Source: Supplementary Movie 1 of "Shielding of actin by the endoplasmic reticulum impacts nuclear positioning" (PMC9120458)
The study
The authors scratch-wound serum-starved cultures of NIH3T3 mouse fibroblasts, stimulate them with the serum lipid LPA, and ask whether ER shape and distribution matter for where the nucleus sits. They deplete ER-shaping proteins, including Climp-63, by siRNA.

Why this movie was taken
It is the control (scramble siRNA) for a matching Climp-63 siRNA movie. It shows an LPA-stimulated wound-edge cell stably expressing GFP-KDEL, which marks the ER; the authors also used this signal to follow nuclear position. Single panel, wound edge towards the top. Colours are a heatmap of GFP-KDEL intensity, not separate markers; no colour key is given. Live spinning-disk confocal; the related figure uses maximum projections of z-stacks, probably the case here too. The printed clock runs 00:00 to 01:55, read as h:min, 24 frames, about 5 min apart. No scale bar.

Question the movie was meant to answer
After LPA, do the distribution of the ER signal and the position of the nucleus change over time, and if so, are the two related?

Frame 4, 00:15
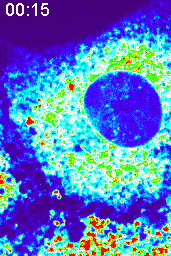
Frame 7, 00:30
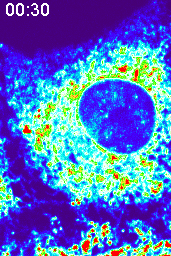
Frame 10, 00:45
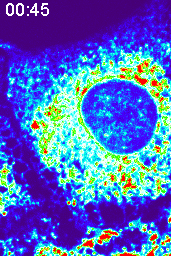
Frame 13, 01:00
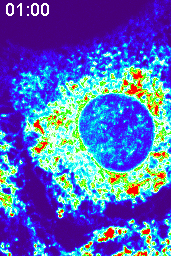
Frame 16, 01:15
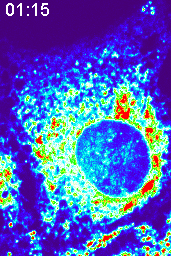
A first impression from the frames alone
ER condenses onto the front of the nucleus before the nucleus moves rearward. Frames: from about 00:25 the broad front cap of GFP-KDEL breaks into very dense patches beside the envelope, while mesh nearer the wound thins. Clear displacement within the cell starts only around 00:50. Known: LPA-driven actin flow moves the nucleus through nesprin-2G/SUN2, an account in which ER need not change first. Inference: ER gathering may be a separate early step that loads or stiffens the nuclear surroundings, or both may be delayed outputs of one actin signal. ER gathers early on the face opposite to the travel direction, so simple ploughing by the nucleus cannot explain it. Local cell thickening is still possible.

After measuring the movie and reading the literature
ER patches brighten before one nucleus moves
In one control cell, bright clumps of endoplasmic reticulum appear beside the nucleus about 20 minutes before it starts moving back, but the front side does not gain more than the other sides, and the paper's many-cell averages do not show the ER changing first.

The claim needs many single-cell onset times, a volume marker and a cell whose nucleus cannot be pulled. None is available here, and the one population test goes against it. What follows rests on one control cell and one Climp-63-depleted cell.

When fibroblasts at a wound edge are given LPA, the nucleus moves away from the wound. The first reader saw ER gather on the wound-facing side of the nucleus before that move and proposed a separate early step.

The order of events is real in this cell. The nucleus keeps its distance from the leading edge until about 43 minutes. Very bright ER beside the front of the nucleus rises earlier, from 2-4% of pixels to about 10% by 35-45 minutes. About half of the apparent contrast comes with a drift in image sharpness; after correction a smaller rise remains. ER nearer the wound thins meanwhile.

The place is not as described. Before the move, average ER beside the front does not rise, and its share of the ring around the nucleus falls, because the flanks gain as well. Only a front-right patch brightens. The forward margin of dense ER recedes from the first frames, so nothing special begins at 25 minutes.

Two tests count against ER gathering as a step that makes the nucleus move. The Climp-63 cell gains front ER more clearly than the control, yet its nucleus drifts back briefly and ends slightly forward. A front patch was therefore not enough for lasting movement there. And in the paper's many-cell plot the average nucleus has covered about a quarter of its path by 35 minutes, when perinuclear ER is still at its starting level; most ER gain comes after 80 minutes (Fig. 2e). Fig. 4i agrees. Without LPA neither changes. Averages can hide the order inside single cells, and the patch also came first before the brief drift in the Climp-63 cell, so an early local step is not excluded.

The best reading is that LPA sets off ER redistribution and nuclear movement in parallel, and this nucleus started late. The shared cause is untested, since actin is not imaged here. Local thickness or focus is the main rival.

The authors already report the accumulation, show this very cell and say it correlates with nuclear movement. They also report that Climp-63-depleted cells gain a little ER without moving their nuclei. What is left is a one-cell timing detail and a lead: both cells clump ER in front, but only the control clears ER from the leading edge.

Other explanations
1) Front ER gathering is a separate early step that loads or stiffens the nuclear surroundings. For: patches precede sustained movement in 1 of 1 control cell and precede the transient drift in the Climp-63 cell. Against: population order; front share of the ring falls before movement; front mean flat; patches without net movement in Movie 2; no mechanical data. About 6%.

2) Local thickening, rounding or focus change. For: sharpness and signal over the nucleus rise from about f6; matching sharpness shrinks the patch rise; no volume marker. Against: a rise remains after matching and blurring; cell mean stable. About 20% as the main cause, and a likely contributor. The paper divides by total cell GFP, not local thickness.

3) Sheet clustering in a centrosome-facing pocket. For: a persistent front patch; Climp-63 binds centrosomal microtubules in U2OS. Against: no centrosome marker; the patch also forms after Climp-63 depletion; accumulation does not need Climp-63-microtubule binding. About 9%.

4) Nuclear ploughing. It cannot make the early front patch (earlier than displacement, wrong side). It remains possible for the rear collar: rear shell onset 49 min (CI 42-53), with the move.

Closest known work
Nearest: PMC9120458 (source, opened). Same: same cell, same accumulation, both time courses plotted. Differs: population order is not ER-first; the front-right patch is visible but not discussed in the passages read. Left as new: only the one-cell patch timing.

PMC8732269 (opened): in U2OS, CLIMP63, KTN1 and p180 set perinuclear ER position and asymmetry through microtubules, with 'hot spots' in the triple knockout. Differs: no LPA or nuclear-movement timing in the passages read.

PMC7195445 (opened): frontally biased ER in migrating cells, used to explain emerin bias. Differs: no timing against nuclear movement in the passages read.

PMC8043254 (opened): same LPA wound assay and actin-driven nuclear positioning. Differs: ER distribution not measured in the passages read.

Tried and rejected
Front share of the ring as evidence of front-specific gathering: falls in the control before and during onset, rejected; in the Climp-63 cell the same ratio does rise (1.70±0.03 to 2.14 at f10), so the measure can detect a front gain.

Mean front density as evidence of net gain: flat, rejected.

Pattern matching of ER strips ahead of the nucleus, to test for bulk rearward flow: scores mostly 0.2-0.5 before onset, too low to decide. The inner strip sums to 13 px against 7 px for the nucleus, frames 1-10, which weakly favours ER moving back first but lies within likely error; the same method on the nucleus scored 0.68-0.91.

Fixed-column rear-edge tracking is unreliable near the neighbouring cell.

Searches found no report of ER-before-nucleus timing; open-access titles and abstracts only.

